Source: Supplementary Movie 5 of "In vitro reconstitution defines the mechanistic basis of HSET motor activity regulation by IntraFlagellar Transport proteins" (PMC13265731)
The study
The authors mix purified proteins in vitro, without cells, to test whether and how intraflagellar transport (IFT) proteins affect HSET (KIFC1), a human minus-end directed kinesin-14 that can crosslink microtubules.

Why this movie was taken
It belongs to the microtubule bundling and sliding assay. Dim, biotinylated, GMPCPP-stabilised template microtubules are attached to the coverslip; bright, non-biotinylated microtubule seeds are added free with the proteins. TIRF microscopy, tubulin channel only (Atto 565, shown in grey), so motor and IFT proteins are not visible here. Left panel: 50 nM GFP-HSET alone. Right panel: 50 nM GFP-HSET pre-incubated with IFT52/70 (100 nM in the assay). The supplementary description says "absence or presence of GFP-HSET", but the panel labels show HSET in both. One frame per minute, clock printed from 0 to 30 min, played at 9 frames per second. A scale bar is drawn; its length is not stated.

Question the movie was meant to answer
How do the bright seeds behave relative to the dim templates over time, and does this differ between the two panels?

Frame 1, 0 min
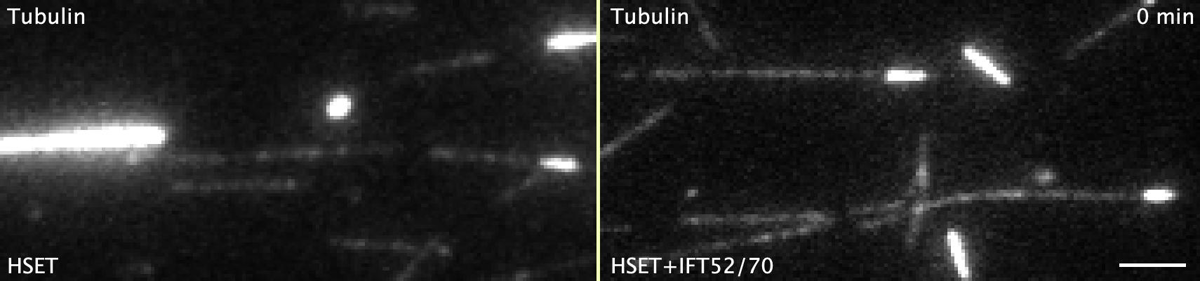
This is a reconstituted motor system with two microtubule populations. Dim GMPCPP templates are tethered to the glass as fixed tracks, while bright seeds are held only by whatever proteins link them to a template. HSET can make that link: in other work, kinesin-14 grips one microtubule with its minus-end-directed motor domains and another with its ATP-independent tail site, typically sliding antiparallel pairs apart and holding parallel ones in place. Because stabilised templates should barely grow or shrink, a seed shifting along its template would report sliding. The test is whether IFT52/70, two IFT-B proteins best known from cilia, changes HSET's crosslinking or sliding.

At 0 min, seeds already lie in line with templates in both panels, consistent with crosslinking. With HSET alone, a short seed sits near one end of a template, and a long, intense rod, probably a bundle, lies along the same line. With IFT52/70, two seeds sit at or near template ends, while two others lie obliquely with no visible template beneath them, so they may be held differently. The close-up shows bare stretches of template that a seed could travel along. Polarity is unmarked, so which end each seed occupies, and whether it is moving or arrested, remains open.

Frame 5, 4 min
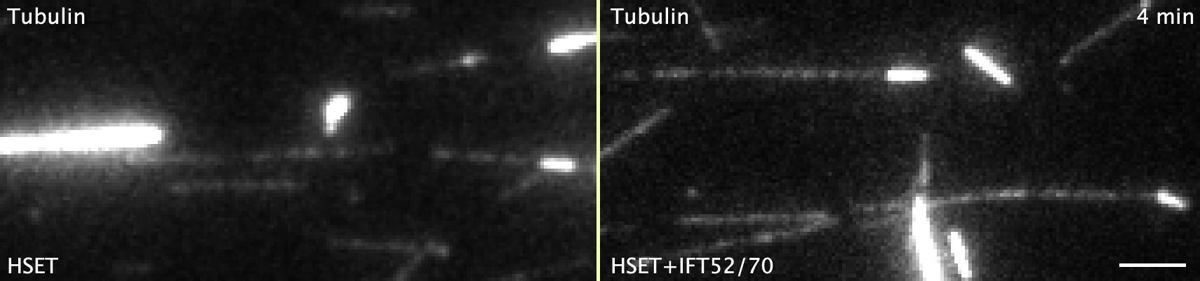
Most seeds stay put, so crosslinking is holding them more than it is sliding them. The end-positioned seeds keep their places for four minutes in both conditions, except one with IFT52/70. That seed starts in line with its template, then swings to different angles, shrinks to a faint point at 2 min and ends up jutting beyond the template. It is probably tethered by one end to the template tip and pivots by thermal motion, tilting out of the thin TIRF layer when it dims. A few motors at the tip would hold it without fixing its angle, as might happen after a seed has slid nearly off, though that slide was not seen.

Between 3 and 4 min a thick, intense rod, perhaps a bundle, appears with its tip at a template crossing. It probably bound from solution. With HSET alone, a small bright particle appears on the upper template by 2 min and shifts slightly toward one end, possibly early sliding. The compact bright object nearby wobbles like a partly tethered seed. The panels do not yet show a clear difference.

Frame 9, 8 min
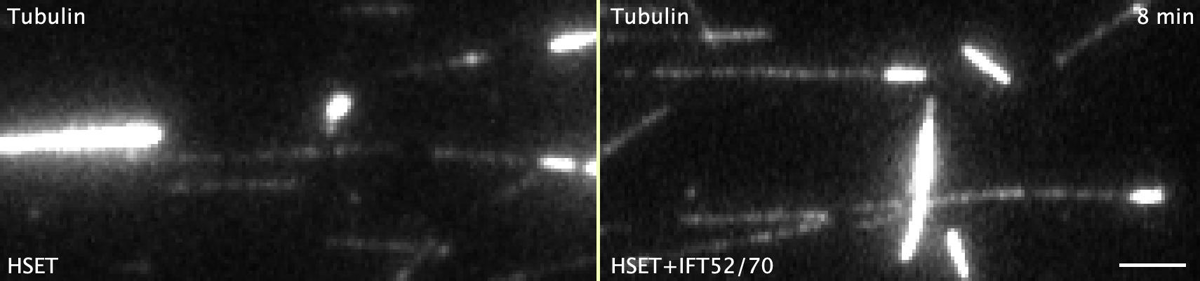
HSET is now clearly sliding a microtubule with IFT52/70 present. The thick rod advances lengthwise in one direction, about one-seventh of its length each minute to 7 min, across the template crossing. It follows a dim filament, probably its template, reaches that filament's end by about 6 min and keeps going beyond it. Steady directional travel argues for motor stepping rather than diffusion, and if HSET drives it, the rod is probably antiparallel to the template and heading for the template's minus end. At this pace the rod's front should already have been in view at 3 min, when nothing was there, so it probably was captured from solution or swung in. Its rear first overhung the template's lower end at another angle; by 8 min it has swung onto the template's own slant, as crosslinks zipper it into line.

Binding is not always stable: a seed lies on the upper-left template at 6 and 7 min and dims by 8 min. The tip-tethered seed dims, pivots, then lies back along the template's end, so its link survived. With HSET alone, the particle on the upper template creeps a little farther toward the template's end and settles, mapped seeds stay put, and another seed appears on the template line at the field edge, perhaps sliding in. One moving rod cannot establish an IFT52/70 effect.

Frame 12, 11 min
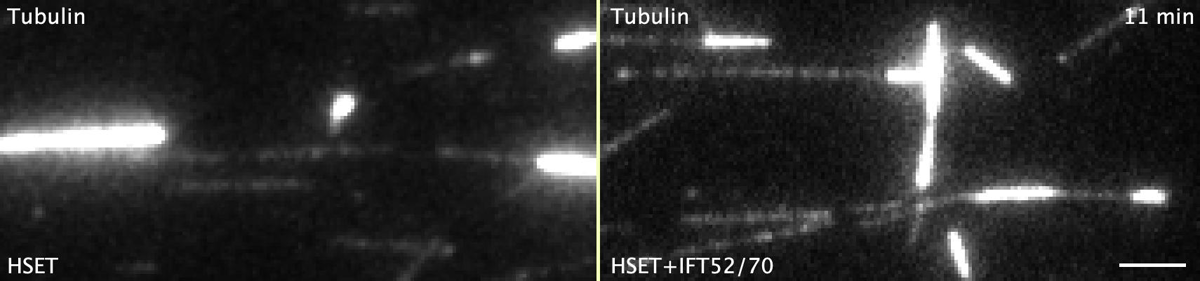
HSET with IFT52/70 carries the thick rod on until only about its trailing third can still be touching its template, and then the rod nearly stops. It travels almost half its own length at constant length, so this is sliding and not growth. Most of that travel is a single large step between 9 and 10 min, over a third of its length and more than twice its earlier pace; the step may reflect a brake released or more motors engaging. By 11 min fewer motors can push, yet the end is still held. The rod's front now also crosses the upper template beside its end seed, and new links there could brake it.

A new seed appears on the lower template by 10 min and shifts toward the end-positioned seed by 11 min, perhaps early sliding. On the upper-left template the weakly held seed is gone by 9 min, baring the template, and a brighter one lands on the same stretch at 11 min, so seeds there exchange with solution.

With HSET alone, the incoming edge seed closes its gap with the resident seed and they merge into a brighter rod, probably overlapping. Sliding therefore probably occurs in both conditions.

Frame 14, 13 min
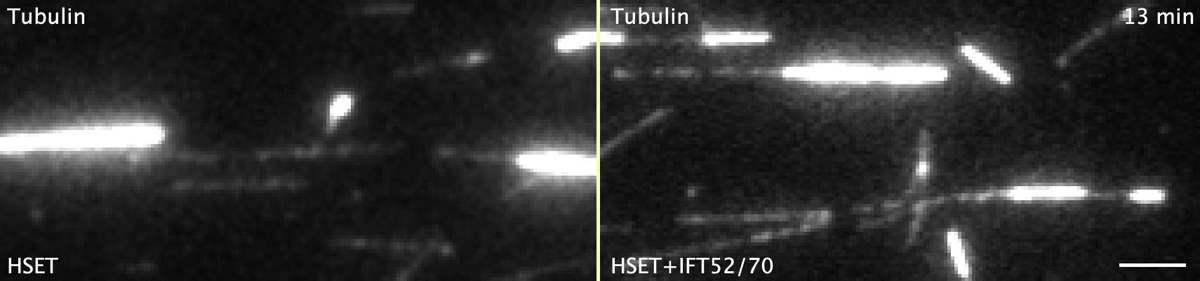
The thick rod changes tracks, showing that HSET with IFT52/70 can hand a microtubule from one template to another. By 12 min the rod moves again, leaving only a short overlap with its template and uncovering a bright spot on that template, where a fainter one was already present before the rod came. Its tilt has also reversed, so the front now leans toward the upper template, probably pulled by links at the crossing. By 13 min a rod of the same length lies along the upper template, covering its end seed. It probably lost its last hold, pivoted at the crossing and was zippered into line by new crosslinks, although most of the swing fell between frames.

On the lower template, the new seed advances by similar steps each minute at constant length toward the stationary end seed, confirming sliding. Another seed appears at the field edge on the upper-left template.

With HSET alone, the merged edge rod extends farther inward, mostly in the first minute, supporting sliding there too; the other seeds hold. The difference so far may reflect which seeds happened to bind.

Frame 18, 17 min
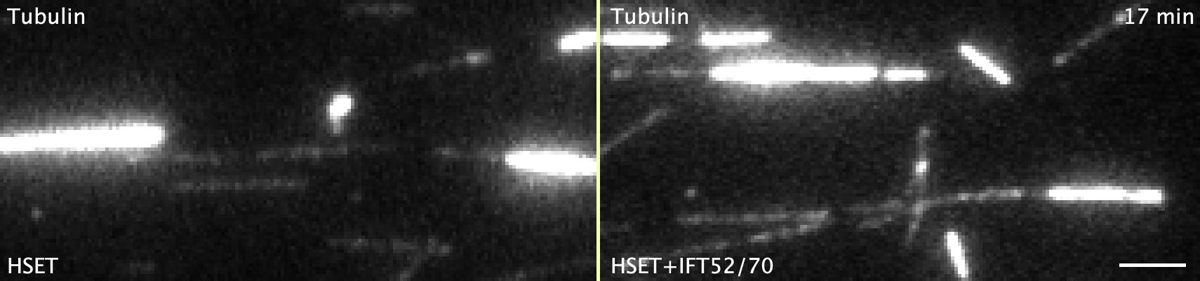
HSET with IFT52/70 is now sliding three microtubules at once. On its new template the thick rod travels a little over two-fifths of its own length, slowly in the first minute and then in nearly equal steps. By 17 min it uncovers the end seed, unmoved throughout, which confirms that the rod had covered it. Zippering onto the upper template probably gave many motors fresh antiparallel overlap to push on.

The seed entering along the neighbouring upper-left template advances the opposite way, so flow or stage drift cannot explain the motion; direction is probably set by each template's polarity. If HSET drives the rod toward its template's minus end, the stationary seed sits toward the plus end and may be held by parallel crosslinks.

On the lower template, the moving seed closes its gap and meets the end seed, which holds its place.

With HSET alone, the edge rod only creeps inward and the other seeds stay put. Sliding now looks more frequent with IFT52/70, but few seeds are in view and their polarity is unknown.

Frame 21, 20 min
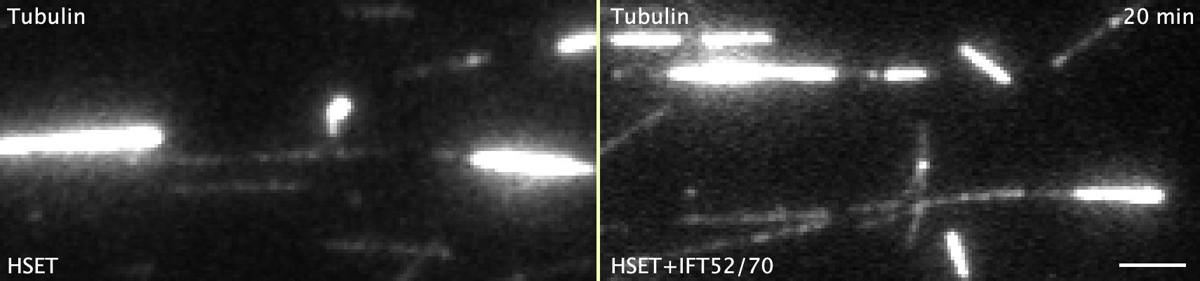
HSET alone now slides a microtubule at a speed comparable to HSET with IFT52/70, which weakens my impression that the two conditions differ. The edge rod's leading end speeds up each minute, and its last step exceeds that of the thick rod with IFT52/70. It may be the incoming seed emerging past the resident one and gaining overlap with the template, but its rear is out of view. The long bundle and other seeds hold.

With IFT52/70, the thick rod keeps its length and direction but slows minute by minute to about half its earlier pace, baring template between it and the unmoved end seed. The oppositely moving upper-left seed clears the field edge but nearly stops before reaching its neighbour, so contact cannot be the brake; lost motor overlap or added static crosslinks might be.

On the lower template, the moving seed does not stop on meeting the end seed. The pair shortens from the rear until 19 min while its far tip stays fixed, so the seeds probably slid into overlap and then stalled, perhaps at the template's end.

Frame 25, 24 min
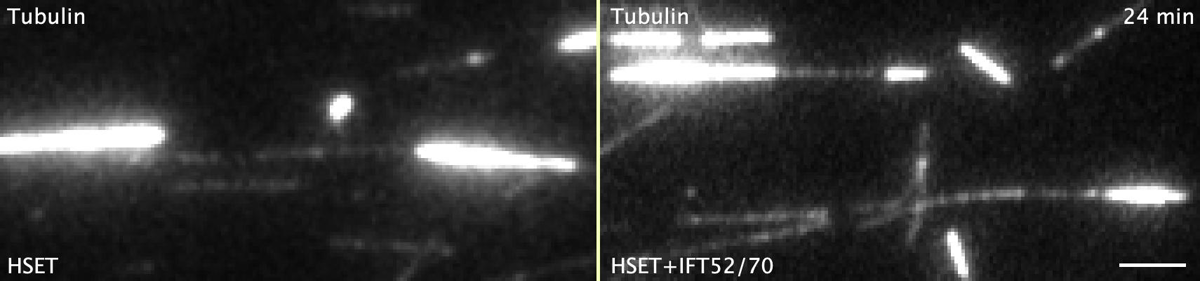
HSET alone now slides microtubules past one another. The edge rod's front keeps advancing, fastest in the last minute, while its rear enters view and stops by 23 min. The rod therefore lengthens and leaves a thin tail. GMPCPP seeds should hardly grow, so the moving seed has probably passed the resident one and is uncovering its rear, as the thick rod did to its end seed with IFT52/70. By 24 min the front has passed the end of its template and is entering the gap before the next one in line.

With IFT52/70, the thick rod keeps a nearly constant speed and length until its front nears the field edge, baring template behind it. The end seed holds still, as do both upper-left seeds.

The stalled pair on the lower template restarts. Its rear advances first, then its outer tip moves past the template's end as well. The incoming seed is probably emerging beyond the end seed, or dragging it along. A small particle also creeps along the upper-right template.

Both conditions show sustained sliding, so any IFT52/70 effect is not one of simple presence or absence.

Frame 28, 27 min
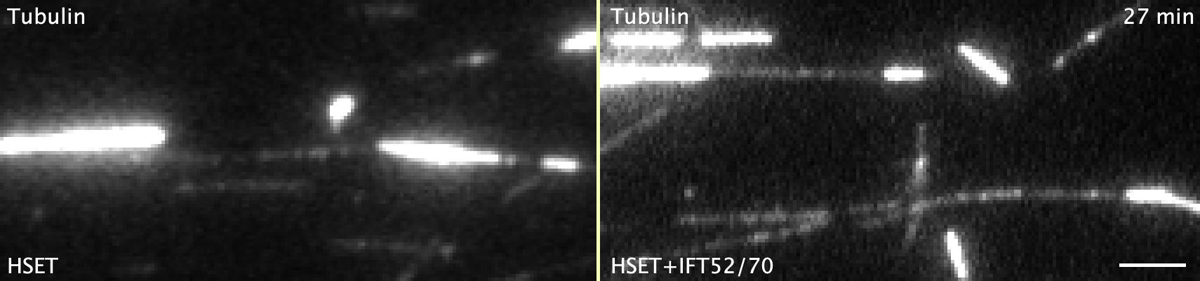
HSET alone slides one seed completely past another. By 25 min the edge rod separates from a short seed that keeps its place, which confirms that the rod had passed over the resident seed and that its lengthening was not growth. The freed rod then nearly holds its length and advances until 26 min, but stalls in the last minute. By then it has slid partly off its template: its front spans the gap beyond the template's end and reaches the tip of the next template in line, while little more than half of it still overlaps its own track. Shrinking overlap leaves fewer motors to push, and links to the second template could hold it in place; the frames do not separate these causes.

With IFT52/70, the thick rod takes two steps similar to those with HSET alone, then a clearly larger one as its front leaves view, while the seeds beside and behind it stay fixed. The lower-template pair moves outward mainly before 25 min, and its visible rear then settles at the end seed's own rear, so the slider is probably moving on over that seed. By 27 min its thinner outer part angles away, probably as a free end overhanging the template tip while crosslinks hold the overlapped part. Sliding speeds still overlap between conditions.

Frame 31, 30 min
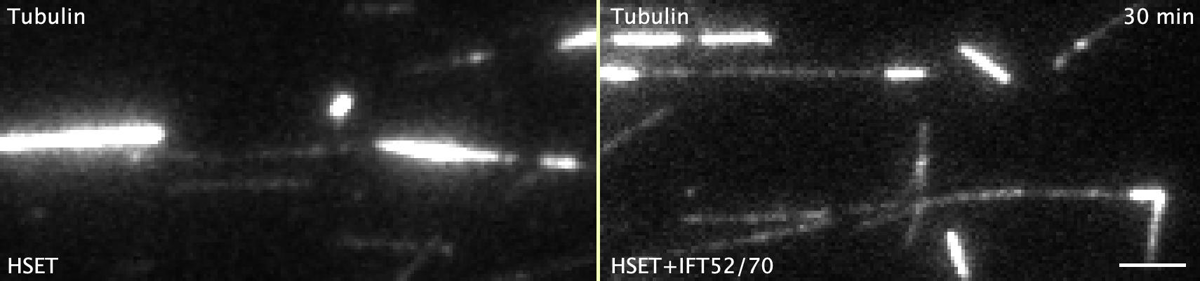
HSET with IFT52/70 keeps sliding to the end, while sliding with HSET alone has stopped. The thick rod's rear takes one large step by 28 min, then two equal steps about half that size, baring template as it leaves view. The particle on the upper-right template creeps on in shrinking steps. With HSET alone, the freed rod stays arrested, so its stall was more than a one-minute pause.

On the lower template, the outer seed swings almost at right angles by 28 min, shrinks to a stub at 29 min and reappears at 30 min, probably after tilting out of the TIRF layer. A stiff microtubule should not bend so sharply, so the slider is probably hinged at the template tip, separate from the end seed that still lies in line. The hanging part is most of the slider's length, so it has probably passed the end seed and slid to its last crosslinks, which tether without aligning it.

More seeds move with IFT52/70, but both conditions slide, and one field each cannot separate an effect from seed polarity or chance.

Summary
HSET links free GMPCPP seeds to tethered templates, either sliding a seed or holding it in place. The seeds that slid kept nearly constant length and moved in one direction, as expected for motor stepping rather than growth or diffusion.

With HSET alone, most seeds held for 30 min. A small particle crept toward its template's end from 2 to about 7 min. One seed entered at the field edge by 8 min, merged with a resident seed by 11 min, slid past it, separated by 25 min and stopped after 26 min, when its front had bridged a gap from its template's end to the next template.

With IFT52/70, a thick rod slid across a template crossing from 4 to 12 min, switched to the upper template by 13 min and slid along it until it was leaving view at 30 min. A seed bound the upper-left template only briefly (6–8 min); a later one moved there opposite to the rod, then stopped by 20 min. On the lower template, a seed reached the end seed by 17 min and moved outward after 20 min. By 30 min a microtubule hung steeply from the template tip, while a short aligned seed remained near the end seed's original place. The slider therefore probably passed it.

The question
The movie answers this partly. It clearly shows seeds either sliding directionally along templates or staying fixed, in both panels. HSET alone slides a seed (8, 17 and 24 min), so IFT52/70 is not required, and the thick rod shows that IFT52/70 does not abolish sliding (8, 17 and 24 min). Three seeds and a creeping particle move with IFT52/70, against one seed and a creeping particle with HSET alone. The largest one-minute steps, up to about three times the fastest with HSET alone, also occur with IFT52/70, but all belong to one unusually bright rod. This fits enhanced sliding but does not establish it: typical speeds overlap, polarity is unmarked, few seeds are visible and each condition has one field. The paired GFP-HSET movie of the same fields shows motor along templates and seeds in both panels; with IFT52/70 it is enriched at the template ends that the upper-template rod, lower seed and small particle move toward, as expected if those are minus ends. IFT52/70 itself is not imaged, and no panel lacks HSET.

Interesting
1. The thick rod changes templates between 12 and 13 min with IFT52/70. HSET crosslinks may let microtubules switch tracks and realign. The switch is nearly certain; its mechanism is not. Faster imaging of polarity-marked crossings, with and without IFT52/70, would test it.

2. Moving seeds pass resident seeds that stay put, with IFT52/70 (13–17 min) and HSET alone (17–27 min). Residents may be parallel to the template and movers antiparallel: the related kinesin-14 Ncd slides antiparallel microtubules, locks parallel ones, and moves sliders around suspended templates, which could help them get past obstacles (PMC7244531). The passing is well supported; the polarity explanation is a guess. Polarity-marked microtubules would test it, alongside seeds bound without HSET to expose nonspecific sticking.

3. Microtubules with IFT52/70 pivot at template tips but stay attached (0–8 and 28–30 min). In the paired GFP-HSET movie the motor is concentrated at this tip and much weaker on the pivoting part, so a local accumulation of HSET probably retains ends after overlap is lost, which could help focus minus ends. Tip polarity and any role of IFT52/70 are unknown. Imaging labelled IFT52/70 at marked ends, and comparing release times with HSET alone, would test it.

